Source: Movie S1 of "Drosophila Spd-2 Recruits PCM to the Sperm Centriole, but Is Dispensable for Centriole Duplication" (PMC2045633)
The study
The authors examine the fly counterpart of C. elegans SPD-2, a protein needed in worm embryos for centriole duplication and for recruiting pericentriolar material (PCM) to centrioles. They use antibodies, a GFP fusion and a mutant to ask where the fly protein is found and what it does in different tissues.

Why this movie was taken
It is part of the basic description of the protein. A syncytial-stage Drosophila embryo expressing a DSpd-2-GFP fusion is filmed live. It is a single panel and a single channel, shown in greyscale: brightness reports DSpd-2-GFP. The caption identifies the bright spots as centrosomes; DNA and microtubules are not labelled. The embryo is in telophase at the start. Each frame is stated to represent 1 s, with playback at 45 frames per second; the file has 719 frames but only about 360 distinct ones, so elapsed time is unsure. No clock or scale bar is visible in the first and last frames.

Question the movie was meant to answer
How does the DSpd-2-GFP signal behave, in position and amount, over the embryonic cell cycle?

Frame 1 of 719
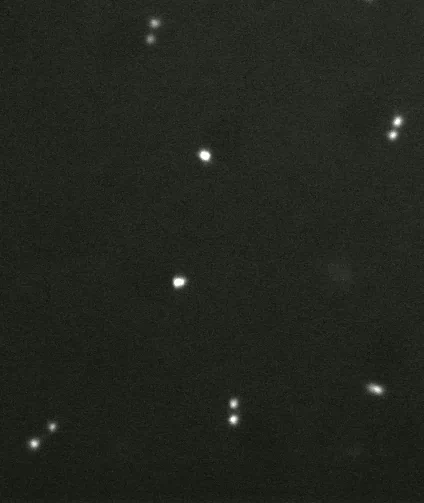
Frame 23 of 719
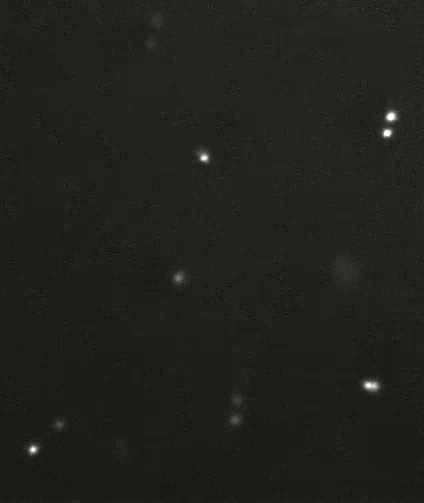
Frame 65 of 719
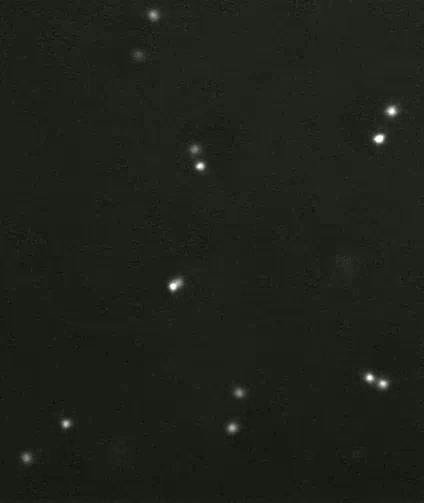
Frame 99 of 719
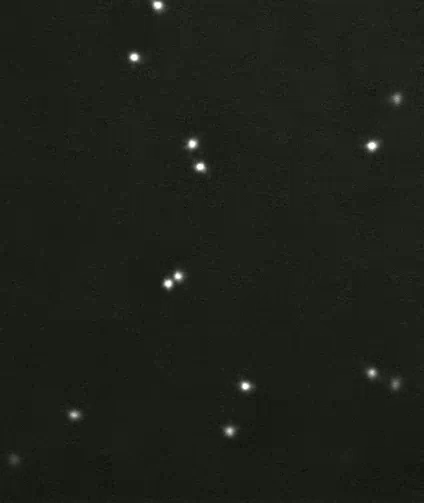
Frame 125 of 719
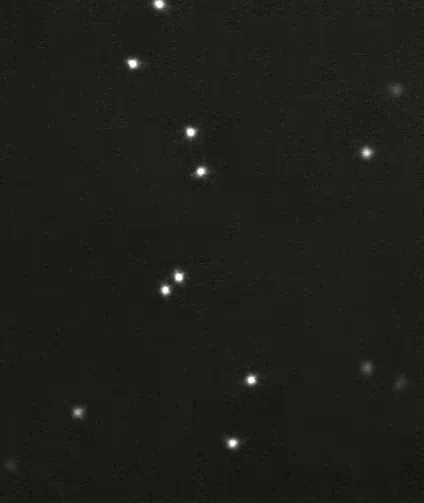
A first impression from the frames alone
The direction in which sister centrosomes first split largely predicts the spindle axis of that cycle. The pair axes are remarkably conserved. The lower-left pair stays within several degrees of its opening axis from frame 1 to 595. The bottom-centre pair starts along one axis, wobbles by up to about 20 degrees and returns near it by 403. The upper right-hand, lower right-hand and upper-left pairs keep their first axis to within about 10-15 degrees while they are measurable, and the two central pairs turn by only about 15-30 degrees. The nuclei drift throughout, so orientation seems to be remembered even though position is not. The notes record small turns but not this overall memory. A guess is that the disengagement direction, or the site where each pair sits on its nucleus, sets the future division axis.

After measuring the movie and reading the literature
Centrosome split direction roughly matches later spindle axis
In one fly embryo, the line along which sister centrosomes move apart stays roughly the line they hold later (7 of 7 pairs within 18 degrees mid-cycle, but only 2 of 4 within 10 degrees by late mitosis), about as expected for two objects simply moving apart with ordinary sideways jitter.

What could not be tested comes first. The film is one embryo in two dimensions, without a nuclear or spindle marker, and only 4 of 7 pairs stay in view until late mitosis. For those four the match between first and late axis is not significant (p = 0.083). The cause of any match is untested.

Each nucleus starts with two newly separated centrosomes, which move to opposite sides and become the poles of the next spindle. The first reader saw that the line joining a pair early on resembles its later line, and suggested a memory of orientation.

Tracking all spots shows a real early resemblance. At frame 231, 7 of 7 pairs had turned by 0.5-18° (mean 8.8°, against 37° when pairs are shuffled; p = 0.0004). It loosens later: at about frame 550 the four remaining pairs had turned 28°, 21°, 10° and 1°, and at 585-597 they stood at 32°, 20°, 18° and 1°. Only the lower-left pair stays within 10° of its first axis throughout (291 of 291 frames; upper-centre manages 65 of 343). Four pairs were already 15-28 px apart when first seen, so their first split was never filmed; of three that were caught near it, two turned 20-30°.

Two bodies moving apart keep their line unless pushed sideways. Early on, pairs gain 6-8 px per 20 frames along the line, with sideways displacement averaging near zero. A memoryless walk with jitter borrowed from the other pairs predicts turns with SD 9-20° by frame 235 and 17-32° by 550. The observed turns fit (lower-tail P 0.15-0.29 for both times and two settings). Against this reading, all totals are slightly low, and the lower-left pair's wandering levels off as a held axis would; the upper-centre pair also falls back at long lag, while the centre and bottom-centre pairs wander freely. A weak restoring influence is therefore neither shown nor excluded.

Doublets formed at the end lie 10-84° from their mother spindle (9 poles), so no fixed rule is seen, though some mother axes are old. The two neuroblast movies cannot test the point.

The source paper has no orientation analysis in the text read, Figures 1-4 or the supplement. PMC8767211 already describes centrosomes migrating round the nuclear envelope and takes the separated pair as the future spindle axis. What is left is a small angle measurement in one embryo: an ordinary consequence of how centrosomes separate.

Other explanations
1. Active memory, or a site on the nucleus that fixes the axis (about 12%). For: lower-left stays within 37-46° for 291 of 291 paired kept frames and its wandering plateaus; total turn is slightly below passive prediction. Against: 3 of 4 long-lived pairs turn 10-28° by 550; centre and bottom-centre wander without a plateau; passive persistence is not rejected.

2. Split axis fixed by the mother spindle (about 5% as a strict rule). Late doublets lie 10-84° from the mother axis (n = 9 poles), and the two poles of one spindle differ (19° and 42°; 10° and 33°): no single parallel or perpendicular rule. Three mother axes (upper-left, upper-right, lower-right) were last measured early, so their angles (75°, 81°, 57°) are weak, and 4 of 9 poles are above 70° or so, so a loose bias is not excluded.

3. Viewing projection (contributes; not the whole cause). Spindles lie parallel to the cortex at this stage, but spots fade with focus and z is not measured.

4. Tracking swap, drift or splice (under 3%). The long tracks have 358-360 points; splice only at 719; translation of the field does not alter pair angles.

5. Shared rotation of the field (minor). 4 of 4 pairs measurable over frames 5-101 turn by -9 to -16°, so turns are not fully independent between pairs; later turns differ in sign.

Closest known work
Nearest: PMC8767211 (opened in passages). Drosophila syncytial embryos, Spd-2-GFP. Centrioles separate at end of mitosis/start of S-phase, migrate round the nuclear envelope while attached and organise the next mitosis; spindles lie parallel to the cortex; the line between fully separated S-phase centrosomes is used as the 'future spindle axis'. Same: separated-pair axis taken as the later spindle axis, same tissue and protein. Left as new: only the angle from first resolution to late mitosis, in 7 (then 4) pairs of one embryo, which that paper does not plot in the passages I read.

PMC9210305 (opened): times separation to opposite sides of the nucleus; no match for angle, axis or orientation.

PMC3069073 (opened in passages): prophase centrosomes migrate to opposite poles by a force balance; no axis persistence in those passages.

Abstracts only: PMC4958339, wing disc, spindle angles vary and do not reliably predict division orientation, a contrasting case; PMC7758162 and PMC10791920, spindle orientation and prophase centrosome positioning outside the fly embryo.

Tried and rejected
- Re-pairing at ~550: not significant, 4 pairs.
- Passive null with own jitter: partly circular, and the centre pair's early jitter (0.09 px² per frame) was unreliable; replaced by leave-one-out jitter, same conclusion.
- Mother-axis rule for late doublets: no fixed angle.
- Frame 719 as a flipped copy of 717: rejected (identity 0.23, left-right 0.17, up-down 0.13, rotation 0.23).
- Real time and µm: not used, timing uncertain and no scale bar on the movie.

